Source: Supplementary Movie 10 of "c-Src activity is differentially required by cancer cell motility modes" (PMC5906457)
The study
The authors use human A375 melanoma cells (BRAF V600E mutant) to ask how the tyrosine kinase Src affects the different ways cancer cells move: on adhesive glass, on non-adhesive glass, in collagen gels, and squeezed in a thin space. Blebs are bulges formed where the plasma membrane separates from the underlying actin cortex.

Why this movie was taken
It shows a cell expressing a constitutively active, open-conformation Src mutant (Y529F) while highly confined under a slab of PDMS held about 3 µm above the glass by beads. Two panels show the same cell, both in greyscale: left, EGFP-c-Src Y529F (where the mutant Src is); right, FusionRed-F-tractin (reports F-actin). Live fluorescence imaging of a ventral Z-section. The printed clock runs from 0 to 148 min over 75 frames, about 2 min apart. No scale bar is visible in the frames supplied.

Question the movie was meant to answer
In a confined cell with active Src, what do cell shape, blebs and movement look like over time, and where are the mutant Src and F-actin?

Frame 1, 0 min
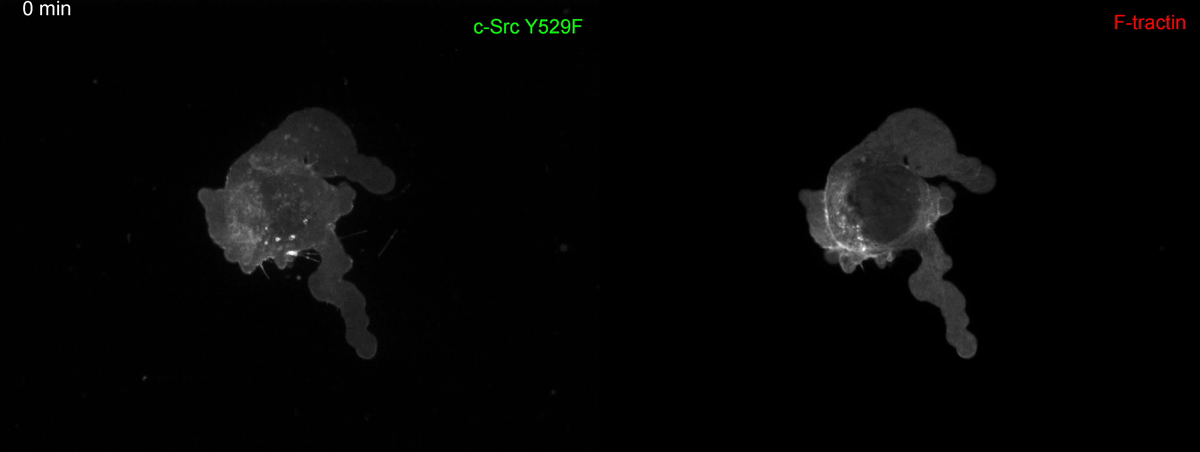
A melanoma cell flattened to about 3 µm is pushing out blebs in several directions. Its actomyosin cortex, a contractile layer tethered beneath the plasma membrane, pressurises the cytoplasm; where the cortex tears or the tethers fail, the membrane balloons outward, and actin usually reassembles under it and pulls it back. In other confined cells, one large persistent "leader bleb" can drive migration with little adhesion. Src, a myristoylated membrane kinase, is normally held closed by phosphorylation of its C-terminal tyrosine; Y529F removes that lock. The experiment asks how this active Src affects blebs and movement.

Already, a broad lobe curves over the nucleus and a long, beaded protrusion extends from the opposite side, with smaller blebs between, so no single leader is evident. F-tractin marks a bright arc across the base of one side bleb, probably the original cortex left behind as membrane detached, while the larger protrusions contain only diffuse signal with faint rims. Mutant Src concentrates in granular patches beside the nucleus, probably endosomal or Golgi membranes, and in bright streaks near the lower edge that could be adhesions. Thin Src-positive fibres outside the body may be retraction fibres, hinting at some attachment. One frame cannot show which protrusions are growing or whether the cell is moving.

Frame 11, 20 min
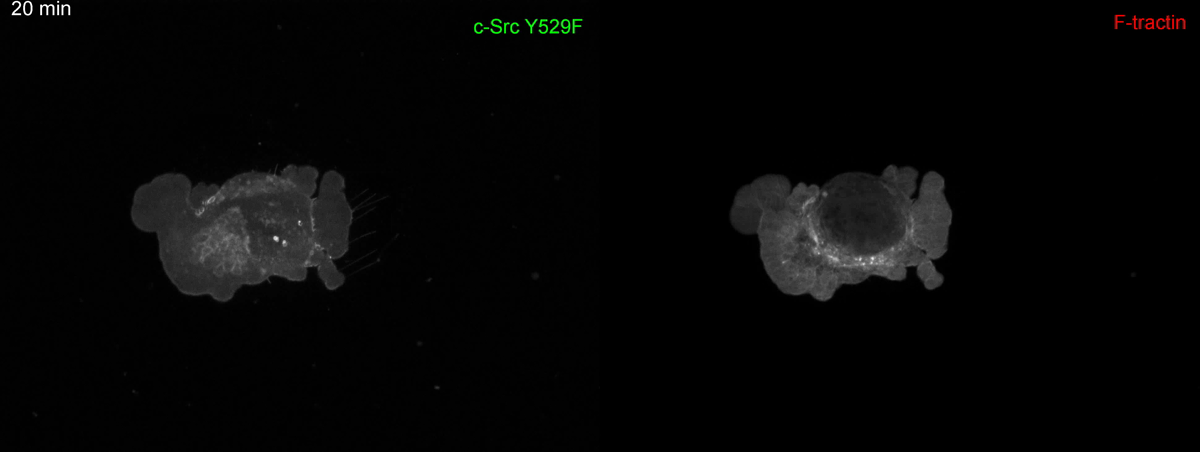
The cell keeps breaking and rebuilding its cortex at new sites, so it blebs vigorously without settling on a leader. The long beaded protrusion shrinks to a short bulb within 4 minutes, and large replacements then emerge and withdraw on different sides every few minutes, including a long upper arm at 12–14 min and a right-hand one at 16–18 min. The nucleus shifts only about two-fifths of its diameter, consistent with opposing protrusions that largely cancel.

The newest lobes are smooth and dim for F-tractin, as expected of membrane with little actin beneath it. The lobe below the nucleus at 14 min has merged by 16 min into a broader region with brighter F-tractin and a defined rim, suggesting cortex reassembly, though changing thickness could contribute. F-actin stays enriched around the nucleus, partly in curved bundles, probably contractile cortex, and partly in clustered bright puncta, so not all of it is cortex.

Mutant Src's perinuclear patch loosens from granular to a reticular mesh by 20 min, while the interiors of the blebs stay dim. The streaks at the lower edge vanished by 4 min, so any adhesions there were short-lived. At 20 min Src and F-tractin both line the border between the body and the right-hand lobe, so folded membrane as well as cortex probably lies there. Src-positive fibres remain where that lobe withdrew, strengthening the retraction-fibre reading.

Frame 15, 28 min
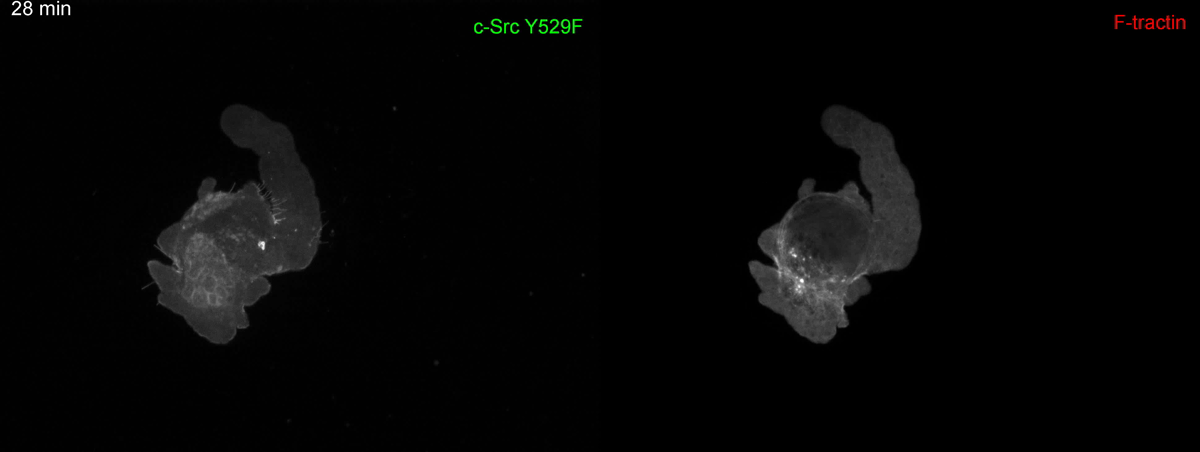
The cell redirects its cytoplasm from one side to the other, so pressure now drives one dominant protrusion instead of many. The lower-left lobe swells at 22 min and a fresh bleb bulges from its side at 24 min, with an F-tractin line across the base. Mutant Src shows no matching line, so this is probably cortex left behind as membrane detached rather than a membrane fold. By 26 min that bleb has gone and a large lobe opens opposite. Two minutes later the lobe is a long, curved arm while the old lobe has shrunk to a crumpled, angular remnant, as expected if contraction there squeezes cytoplasm across.

The arm contains only dim, even F-tractin without a strong rim, suggesting little cortex yet. It resembles a leader bleb, but the nucleus drifts about half its diameter away from it, so it is not pulling the body.

Mutant Src stays in its reticular perinuclear patch and is faint in the arm. The F-tractin puncta seen beside the nucleus since the start still cluster in this same region; actin on endosomes is one possibility.

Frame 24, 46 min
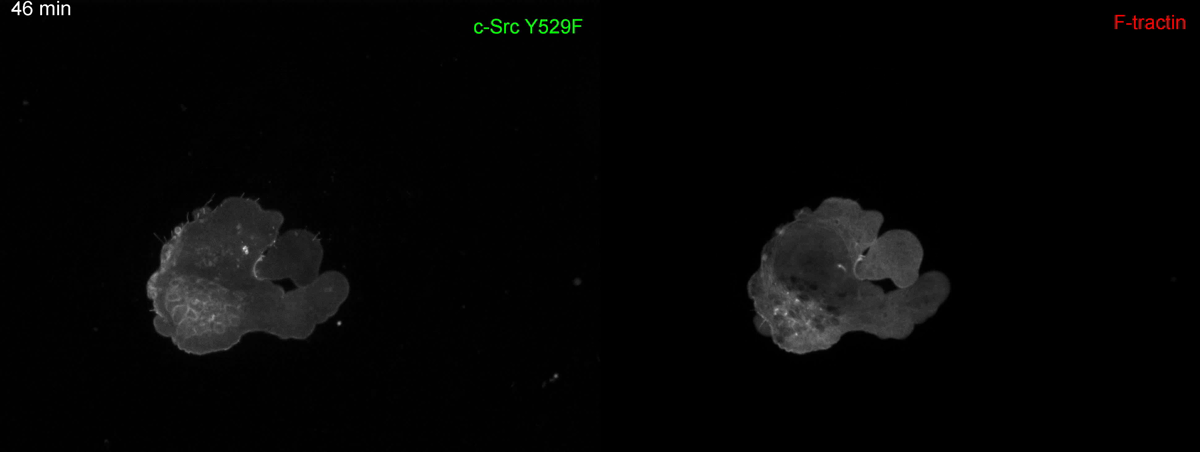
The cell does not keep its dominant arm: contraction and pressure release keep shifting round the cortex, so the earlier switch to a single protrusion was only transient. By 32 min the arm has shortened while a second lobe opens beside it. That lobe becomes a beaded chain by 34 min, hangs on a thin neck at 36 min, and is a small round bleb by 44 min. The original arm is almost withdrawn by 38 min, when a broad sheet spreads at the lower left. By 40 min the sheet has drained and a new curved arm fills on the opposite flank, thinning to a stalked club by 44 min before another arm emerges below it at 46 min. The nucleus shifts only about two-fifths of its diameter, so these large protrusions produce little net travel.

The narrow necks suggest local cortical constriction at the base, which would choke cytoplasmic flow. At 46 min bright F-tractin arcs line one neck, but mutant Src traces the same curve, so membrane lies there as well as cortex and the arc alone does not prove constriction.

Mutant Src keeps its reticular perinuclear patch, next to F-tractin puncta and round dark vesicles. Both markers brighten in one patch at the lower edge at 32 min, but it is gone within 2 minutes, arguing against a stable adhesion.

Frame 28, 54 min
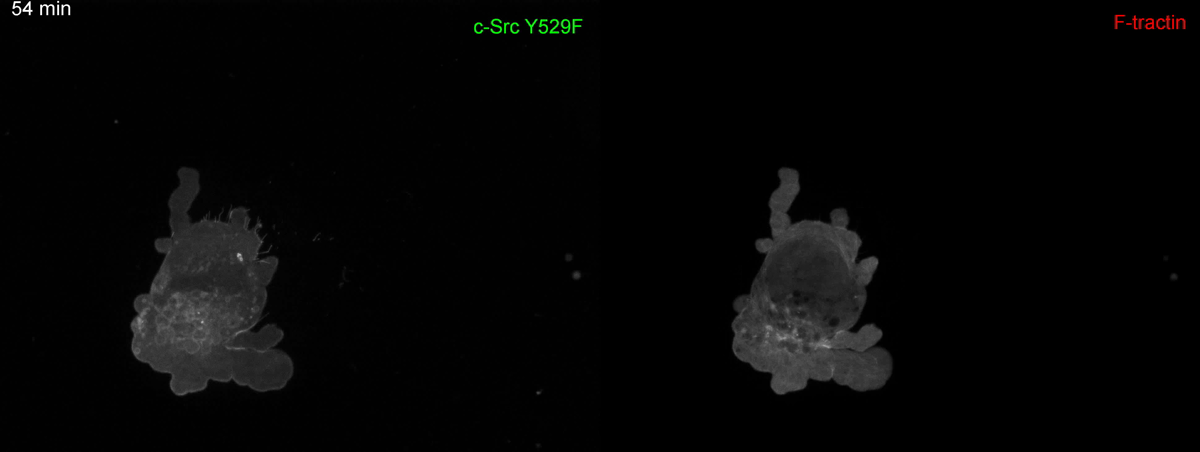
The cell runs its bleb cycle to completion at several sites at once, with clearer evidence here that rebuilt cortex drives retraction. The round club beside the nucleus gains a bright F-tractin rim at 50 min and has been taken back into the body by 52 min, as expected if actin and probably myosin assemble under bare membrane and contract it. The arm below it collapses to two small, rimmed blebs over the same 4 minutes.

The displaced cytoplasm probably feeds new outlets: a lobe spreads along the lower left, a beaded protrusion extends above the nucleus at 52 min, and by 54 min a large, dim lobe opens at the lower right. F-tractin is bright at the base of a narrow bleb beside it, consistent with contractile cortex there.

Mutant Src faintly outlines the rimmed bleb but stays concentrated in its perinuclear patch. Src-positive fibres trail from the collapsing arm, as expected of retraction fibres, so it probably held local attachments. The nucleus hardly moves: no leader bleb has formed.

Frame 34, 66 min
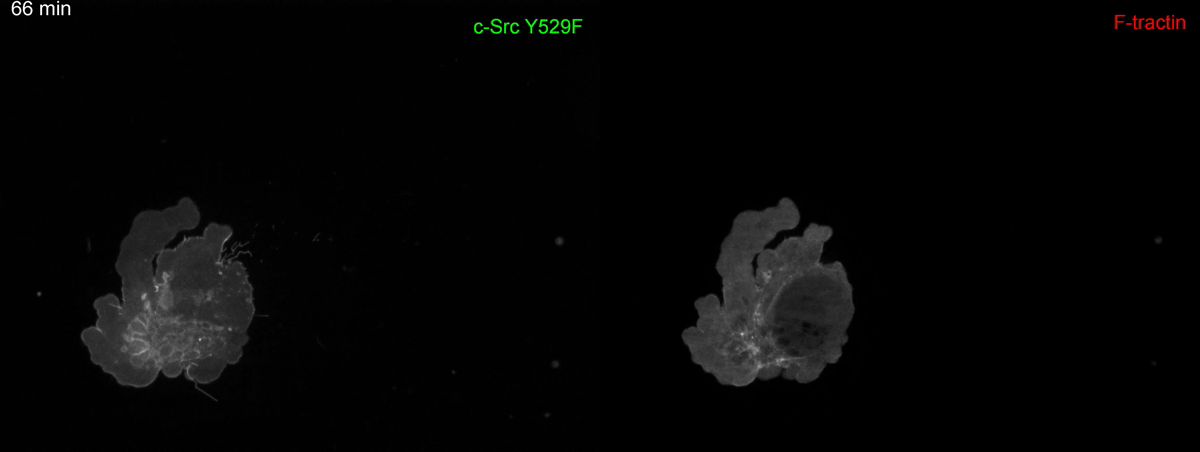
The cell keeps cycling its blebs around the perimeter, each outlet lasting only a few minutes. At 56 min an F-tractin line crosses the base of a new lower-left lobe, probably cortex left behind as membrane detached. The lower-right lobe shrinks by 58 min to a round bleb with a bright F-tractin neck, supporting constriction at the base. A bottom lobe then opens at 60 min, broadens at 62 and is largely gone at 64, when a large, dim arm curves up from the left and the lower-left cortex turns angular and bright, consistent with contraction pushing cytoplasm into it. That arm is already narrowing at 66 min.

Mutant Src is not confined to the perinuclear patch: it brightens at retracting blebs and in loops beside merging lobes at 56 and 64 min, probably folded plasma membrane, some of which may be internalised. The patch itself resolves into tubules and rings. The nucleus drifts nearly half its diameter away from the new arm, so the arm is not leading.

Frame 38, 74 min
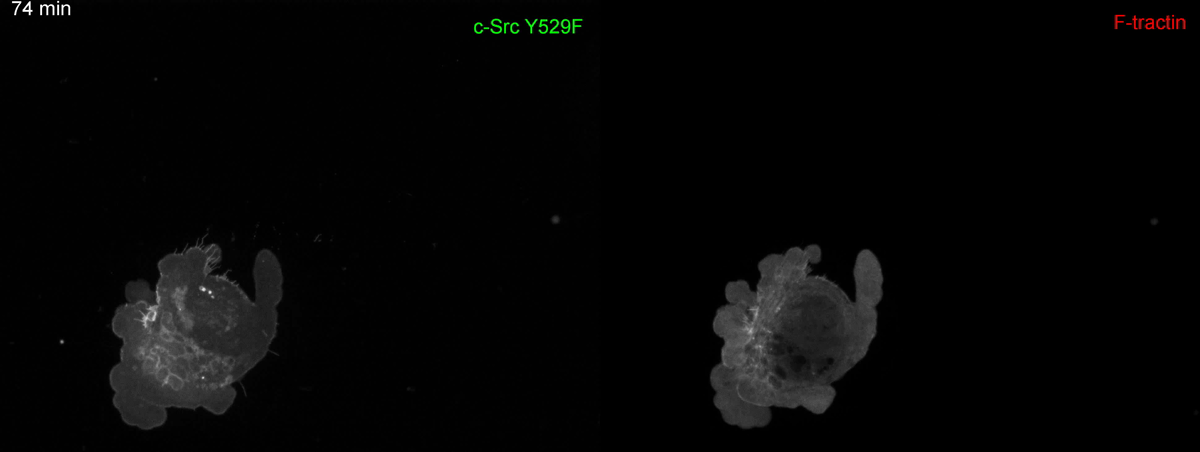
The cell again shunts its cytoplasm from one flank to the other, and the reversal takes only about 2 minutes. The left arm shortens to a club by 68 min and a round, F-tractin-rimmed bleb by 70 min. At 72 min the whole left flank has shrunk to stalked remnants bright for F-tractin, while a smooth, dim crescent inflates around the opposite side of the nucleus. Contraction of rebuilt cortex on the left probably drove that filling. The crescent narrows to a finger by 74 min as fresh blebs reopen on the left, so this outlet does not become a leader either, and the nucleus barely moves.

Mutant Src brightens with F-tractin at the collapsing left edge, where compacted membrane probably concentrates both; local Src signalling to actin cannot be excluded. Src also outlines round, F-tractin-dark vesicles below the nucleus, consistent with large endosomes or macropinosomes. Fine F-tractin-positive spikes fringe the upper edge as its lobe withdraws, probably retraction fibres, although filopodia are possible.

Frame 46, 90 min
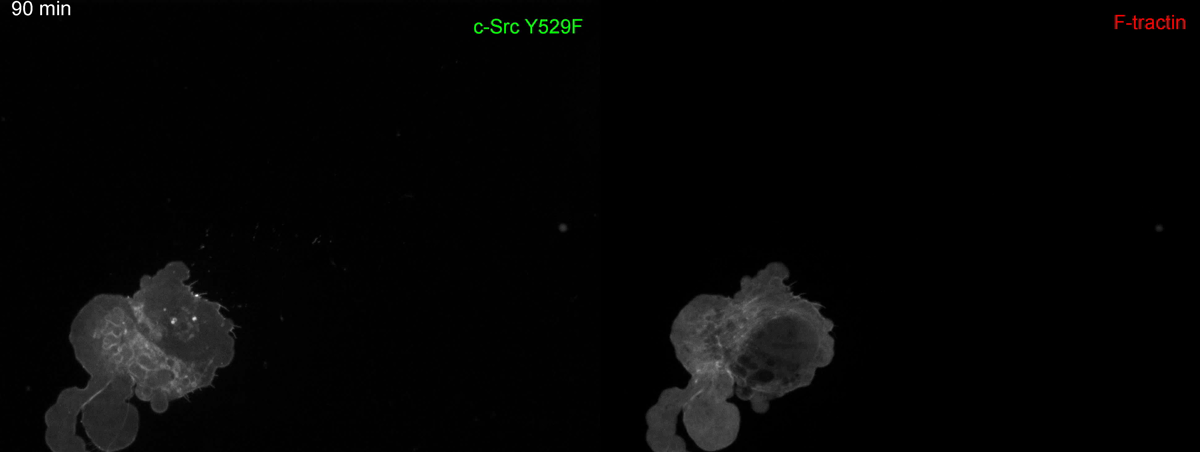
The cell still reverses its outlets every few minutes, but it now sends cytoplasm repeatedly toward the lower left. The finger beside the nucleus rounds up by 76 min and is nearly gone by 80, leaving fine spikes on that flank, as a long lower-left protrusion extends beyond the field. That protrusion has shrunk by 84 min to two blebs joined at a bright F-tractin node, while a dim, kinked arm rises on the opposite side. By 88 min the arm is gone and the lower-left outlet has refilled. The node is probably a contractile neck whose constriction gates flow.

At 80 min F-tractin crosses the base of a left bleb without a matching Src line, so it is probably residual cortex; by 84 min the bleb is gone and the edge there is bright and spiky.

Mutant Src marks the walls of packed, F-tractin-dark compartments, so much of what looks like a network of tubules is probably the borders of large vesicles or folds. Some reach the left lobe by 90 min, so organelles have followed the cytoplasm. Src and F-tractin also line the cleft between the lower lobes, probably as folded membrane and cortex. The nucleus has shifted about two-fifths of its diameter toward the lower left, a modest bias without a stable leader.

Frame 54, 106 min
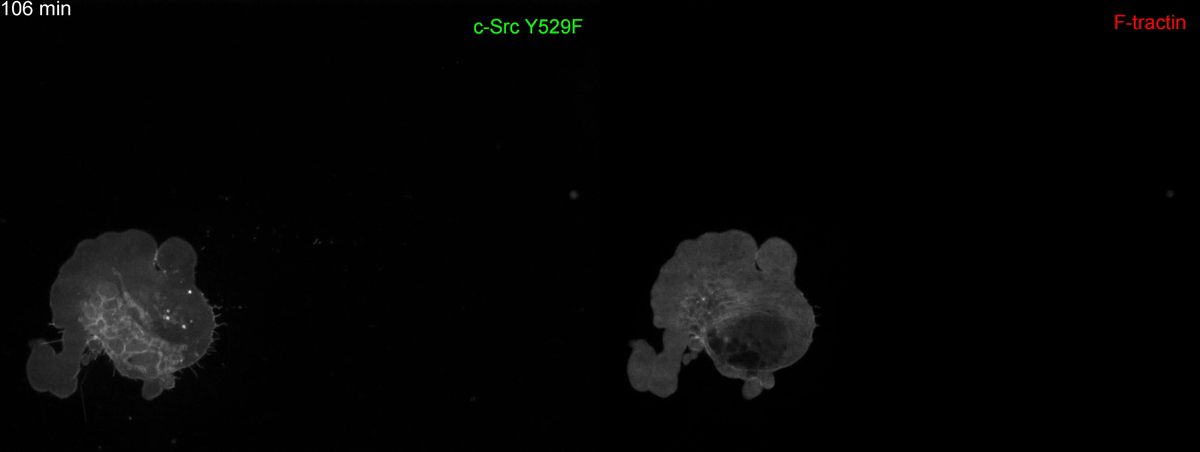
The cell reverses its outlets twice more, keeping pressure-driven flow but no lasting front. The lower-left protrusions drain between 90 and 96 min as an upper lobe and a neighbouring finger fill. By 100 min the finger is only a stalked bleb, while two long, dim arms extend at the lower left. Those arms have collapsed by 104 min, and a broad lobe then spreads over the upper left.

At 96 min F-tractin and mutant Src both brighten in the small blebs left at the lower left, so membrane and rebuilt, probably contracting cortex are compacted there together. Src-positive fibres stretch from that flank, supporting brief attachment. F-tractin bundles also curve over the nucleus, probably contractile arcs.

At 104 min Src and F-tractin share a line across a lower-left bleb's base. Unlike the Src-free basal line at 80 min, this is probably folded membrane with cortex, so basal lines are of two kinds. Src otherwise stays on its perinuclear puncta and on the walls of F-tractin-dark compartments, some of which overlap the nucleus. The nucleus shifts about a third of its diameter leftward.

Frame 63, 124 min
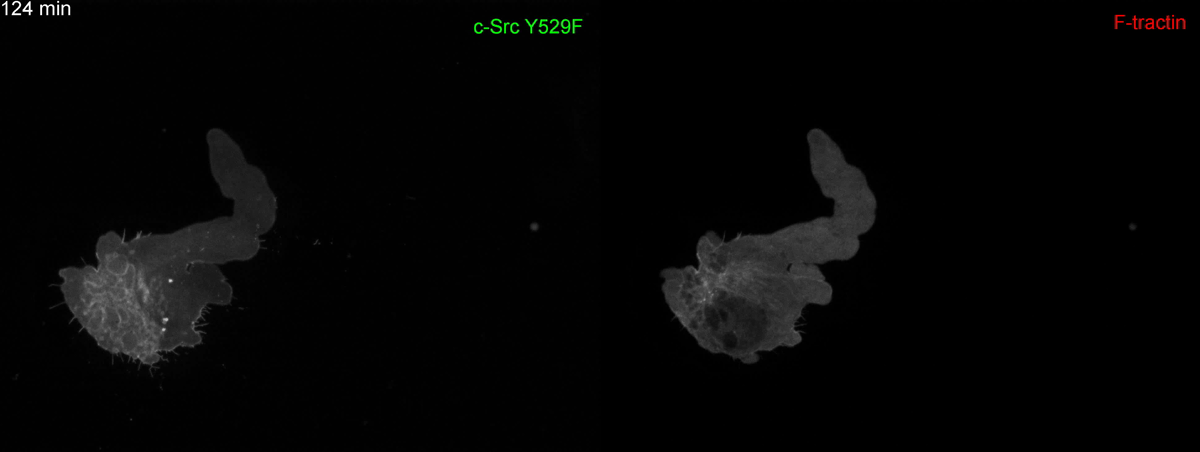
The cell now drives its cytoplasm mainly away from the side it had favoured, but still fails to hold a leader bleb. The lower-left outlet stretches into a narrow, bent arm at 108 min; by 112 it has collapsed into small blebs crossed by a band bright for F-tractin and mutant Src, while a smooth, dim arm fills on the right. The shared band suggests compacted membrane with cortex, and contraction there probably powers this shunt. The right outlet persists as a shortening, bulb-ended lobe until 120 min while the left refills; both markers also mark a cleft at its base at 114 min. By 124 min the left is again angular and fringed with spikes, and a long, bent arm extends at the upper right.

F-tractin bundles run beside the nucleus toward the outlet bases, where they might carry tension or be aligned by flow. Neither marker accumulates at the arm tip. Mutant Src rings large compartments whose F-tractin-dark interiors show within the nuclear oval, so in this ventral section they probably lie beneath the nucleus. The nucleus shifts about a third of its diameter, away from the arm, so even this large protrusion has not pulled the body forward.

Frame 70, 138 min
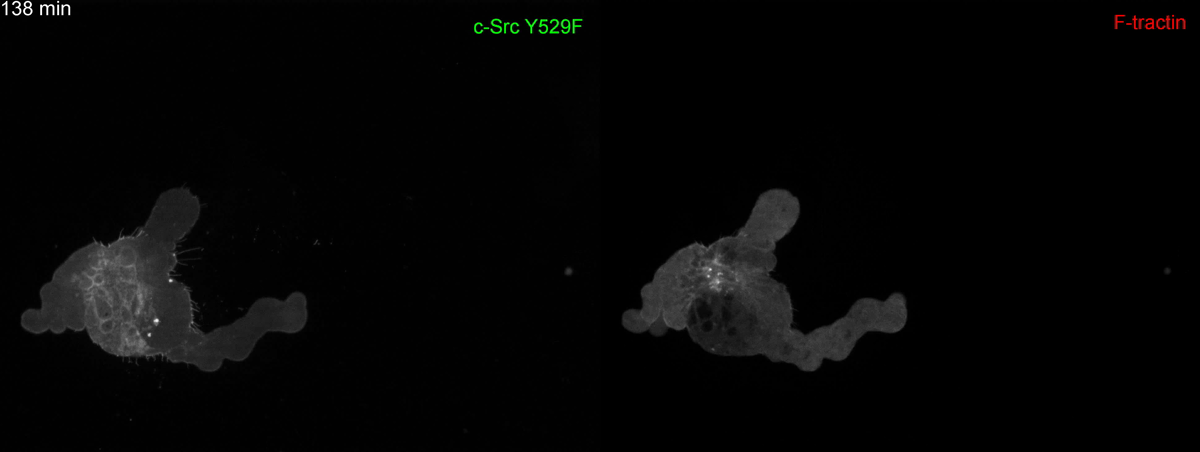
The cell holds one outlet longer than usual but then redirects its cytoplasm, so greater persistence still does not give a front. The bent arm remains long until 128 min, then shortens gradually to a club by 138 min. It never gains a bright F-tractin rim, so it may be draining into newer, weaker sites as much as being squeezed.

Those sites open in turn: small left and lower-left blebs, a stalked upper bleb by 132 min, and two short lower-right blebs at 134. From this last region a beaded arm extends within 4 minutes. At 136 min an F-tractin line separates off its dim tip, suggesting that new blebs form on older ones and build the arm stepwise. A left lobe also spreads by 138 min.

F-tractin puncta brighten beside the nucleus, probably actin on clustered endosomes, while mutant Src outlines round compartments overlapping the nucleus. A branched Src-positive fibre marks where the upper bleb withdrew, consistent with brief attachment. The nucleus barely shifts.

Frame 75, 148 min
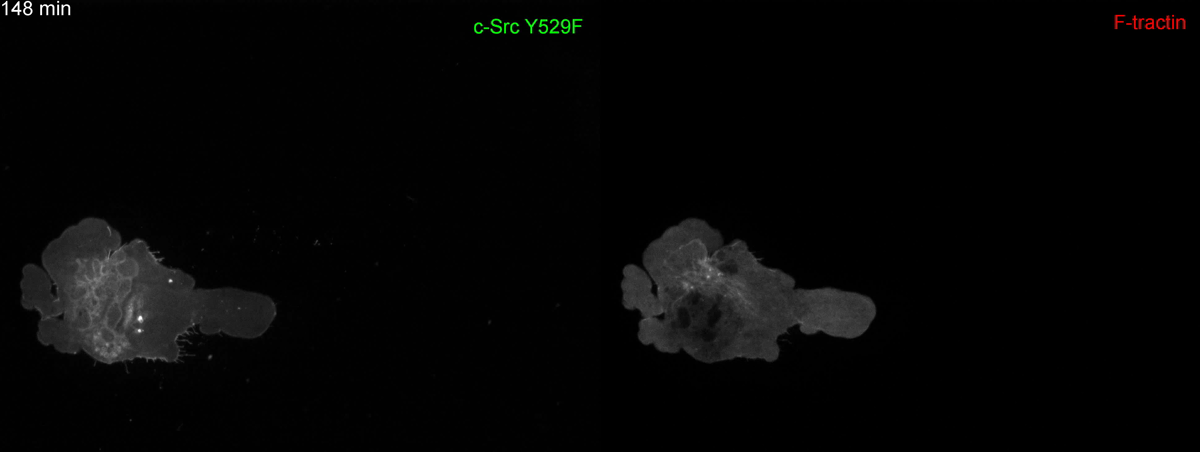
The cell ends the sequence as it began, cycling blebs around its perimeter without a lasting front. The upper club drains into the body by 142 min, and the left lobe collapses to a spiky edge by 140 before blebs reopen there and below. By 148 min a smooth dome bulges at the upper left with an F-tractin line across its base and no matching Src line, probably residual cortex, and a neighbouring bleb hangs on a thin connection.

The right arm persists throughout, straightening from a beaded chain into a shorter, broader club. Merging of its bleb segments would explain this. It gains no bright cortical rim and its tip does not advance. F-tractin bundles fan from beside the nucleus toward its base, yet the nucleus shifts only slightly, away from the arm.

Mutant Src stays on its network and brightens in puncta and folds beside the nucleus, with no enrichment at the arm tip. The large F-tractin-dark holes inside the dim nuclear oval are ringed by Src, so they are membrane-bound compartments or folds lying against the nucleus rather than nucleoli.

